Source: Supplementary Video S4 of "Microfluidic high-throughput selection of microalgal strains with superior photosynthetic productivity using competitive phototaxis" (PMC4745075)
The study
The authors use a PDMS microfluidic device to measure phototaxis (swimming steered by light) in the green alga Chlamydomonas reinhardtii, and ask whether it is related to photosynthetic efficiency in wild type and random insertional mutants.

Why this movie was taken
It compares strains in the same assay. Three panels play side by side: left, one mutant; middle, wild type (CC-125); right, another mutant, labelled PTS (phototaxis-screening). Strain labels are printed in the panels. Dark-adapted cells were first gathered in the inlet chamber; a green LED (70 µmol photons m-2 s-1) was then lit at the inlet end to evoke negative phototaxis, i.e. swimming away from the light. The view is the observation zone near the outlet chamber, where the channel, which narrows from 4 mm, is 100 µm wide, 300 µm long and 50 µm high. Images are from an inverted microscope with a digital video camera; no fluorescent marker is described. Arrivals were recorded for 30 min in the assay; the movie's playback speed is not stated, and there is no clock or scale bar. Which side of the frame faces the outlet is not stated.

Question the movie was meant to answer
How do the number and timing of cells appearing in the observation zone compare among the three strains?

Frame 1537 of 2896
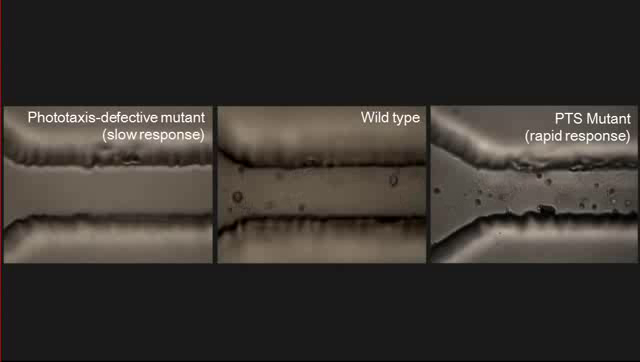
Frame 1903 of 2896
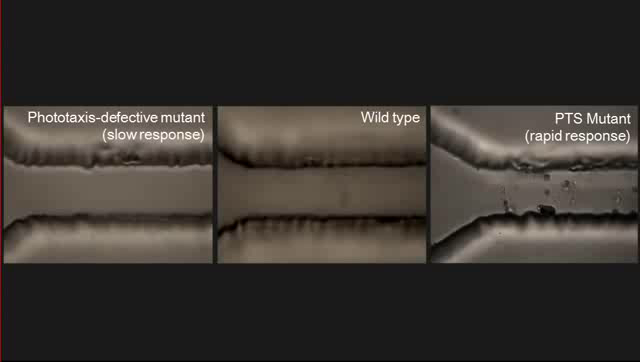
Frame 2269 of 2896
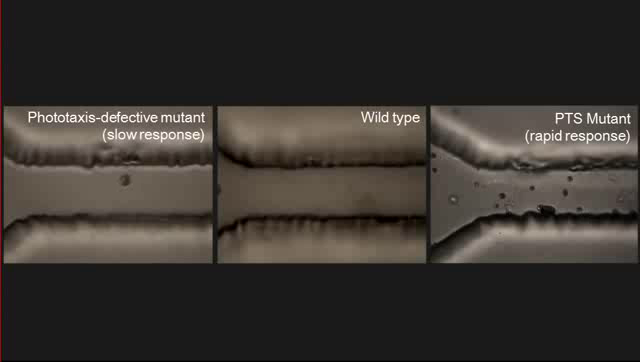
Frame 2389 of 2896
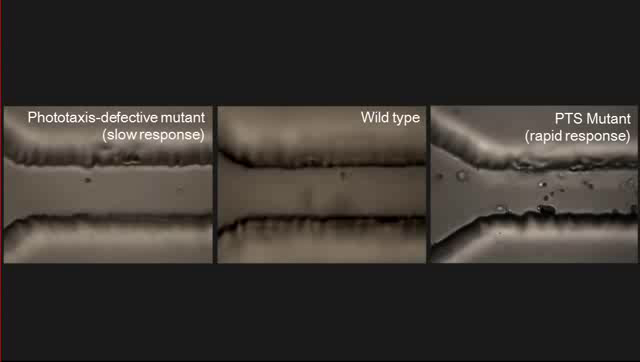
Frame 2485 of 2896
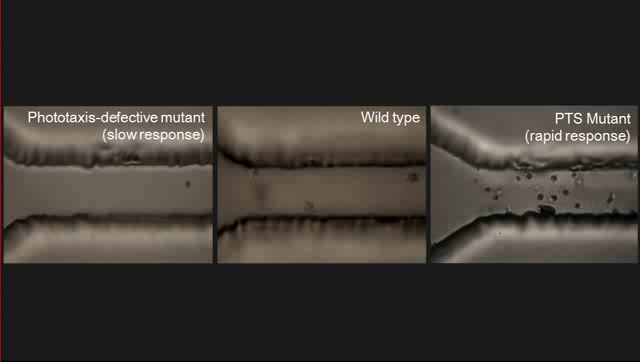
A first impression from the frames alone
One defective-mutant cell runs, stops, reverses and revisits the neck for about 460 frames. Seen: one large cell enters, stalls beside a wall, darts toward the flare, returns about two channel widths upstream, pauses, retreats again and finally leaves at the flare. It blurs on each retreat, so it probably changes depth. A lasting flow should not move one cell both ways. Inference: the cell can swim but its sign or heading of light steering is unstable, as if it alternated between positive and negative phototaxis or ran randomly with long pauses. This differs from an inability to move or to sense light. It is one cell, and identity through the blurred stretches is probable, not certain.

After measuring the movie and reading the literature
One oversized alga dithers before leaving the channel
In the slow mutant's channel, one alga about twice the usual diameter swam back and forth, paused three times and finally left the way most cells were going, but backward steps are also common in wild-type cells, so one such path does not show that the mutant flips its response to light.

The tests that would decide the cause (light off, light from the other end, redox reagents, full-rate tracking) cannot be run, and the one population test that my first explanation needed came out against it.

What is seen is one cell. In the slow mutant's panel it enters at frame 1911, swims towards the flare, stops by the upper wall, darts almost to the flare, retreats two channel widths, returns and stops, retreats again, returns, pauses a third time and leaves at the flare by 2371. It is found in 94 of 94 kept frames. Its width, 9.4 pixels or about 20 um, is nearly twice that of later cells, so an exchange of cells during the blurs is unlikely, though unseen intermediate frames leave some doubt.

The cell swims: its forward runs match wild-type speed. Flow does not explain the path. Its last forward run is as blurred as its retreats, a small cell advances while it stands still, and while another large cell retreats its neighbours advance.

The first reader proposed an unstable sign of light steering, or random running with long pauses. The second half fits better. I first thought that only oversized cells in this panel turn back, because 3 of 3 large-object visits do (two or three cells). Counting weakened that. Small mutant cells after frame 2377 also step backwards, in 18 of 77 isolated moving steps, and only 2 sustained forward small-cell tracks passed strict linking, with none backward. The wild-type panel is similar, 35 of 185. Its large cells step back in 25 of 94, not clearly more than its small ones, and in Video S3 large cells did so in 1 of 19. Size is therefore not shown to be the cause. A second, chance-corrected estimate gives the mutant a higher backward fraction than wild type (0.25 against 0.06) with overlapping intervals, so weak steering across the strain is neither shown nor excluded.

Wild type also has a large cell crossing upstream and hovering cells in Video S3. The behaviour is thus not peculiar to the mutant.

The source paper's figures and supplements that show this assay give arrival counts, not paths. The nearest study that I opened, PMC9683786, already describes runs, stops, tumbles, wall interaction and individual variation in confined Chlamydomonas. Fast sign change is known too (PMC5471259). What remains is a real, well-tracked single case with a plausible ordinary explanation; its mechanism is untested.

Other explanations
1. Sign switching in this one cell (about 15%). For: retreats of up to two channel widths. Against: the channel forces motion along the light axis anyway. The deciding tests (light off or from the outlet, redox reagents) cannot be run.
2. Strain-wide weak or unstable steering (about 12%). For: after correcting for chance pairs, small mutant cells have a backward fraction of 0.25 (CI 0.10-0.35) against 0.06 (CI -0.08-0.15) in the wild-type panel, and 3 of 3 large visits reverse. Against: intervals overlap, the isolated-cell count gives almost no difference (0.23 against 0.19), the movement is still net leftward, and 0 sustained rightward small-cell tracks were found. Not excluded.
3. Flow, oscillating or layered (about 5%). For: both retreats are blurred. Against: the final forward run is equally blurred; a small cell goes x 198->179 at 2321-2341 while the large one goes 89->85; while the third large visitor retreats 190->204 at 2841-2851, neighbours go 154->143 and 175->166.
4. Exchange of cells in the blurs (about 6%). Against: one object at a time, continuous path, same unusual size afterwards.
5. Editing or compression artefact (about 2%). Many panel frames are duplicates, consistent with an empty panel; the track is smooth.

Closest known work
Nearest: PMC9683786 (opened, passages; eLife 2022). Same: single C. reinhardtii switch between run, stop and tumble, interact with walls, and differ between individuals in microfluidic confinement. Differs: closed droplet traps, no directional side light, no insertional mutant. What is left as new is only one (at most three) large-object case in a slow mutant under side light.
PMC5471259 (opened, passages; Sci Rep 2017): cells pass from positive to negative phototaxis after about 11 s near a light maximum. Differs: a light gradient and consistent adaptation over 3290 tracks, not repeated reversals.
PMC8309459 (opened, passages; Plants 2021): ROS-dependent sign and always-positive insertional mutants. Differs: stable sign, population assay.
PMC7619487 (not opened, search opening only): choice between two lights.
PMC4745075 (source, opened): arrival statistics only.
A search on size and steering found no direct match in titles or abstracts.

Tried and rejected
'Only oversized cells turn back while small ones run straight': my first conclusion, withdrawn after checks. Size causes reversal: not supported in wild type. Strain comparison of backward steps: two estimators disagree in size and both have overlapping intervals, so no difference is claimed. Earlier automatic linking makes wrong links in crowded frames. The first tracker stuck on compression residue, refitted in a check. Layered flow: rejected. Speed in um/s: not claimed, playback rate unknown. Full-rate identity check: impossible here.

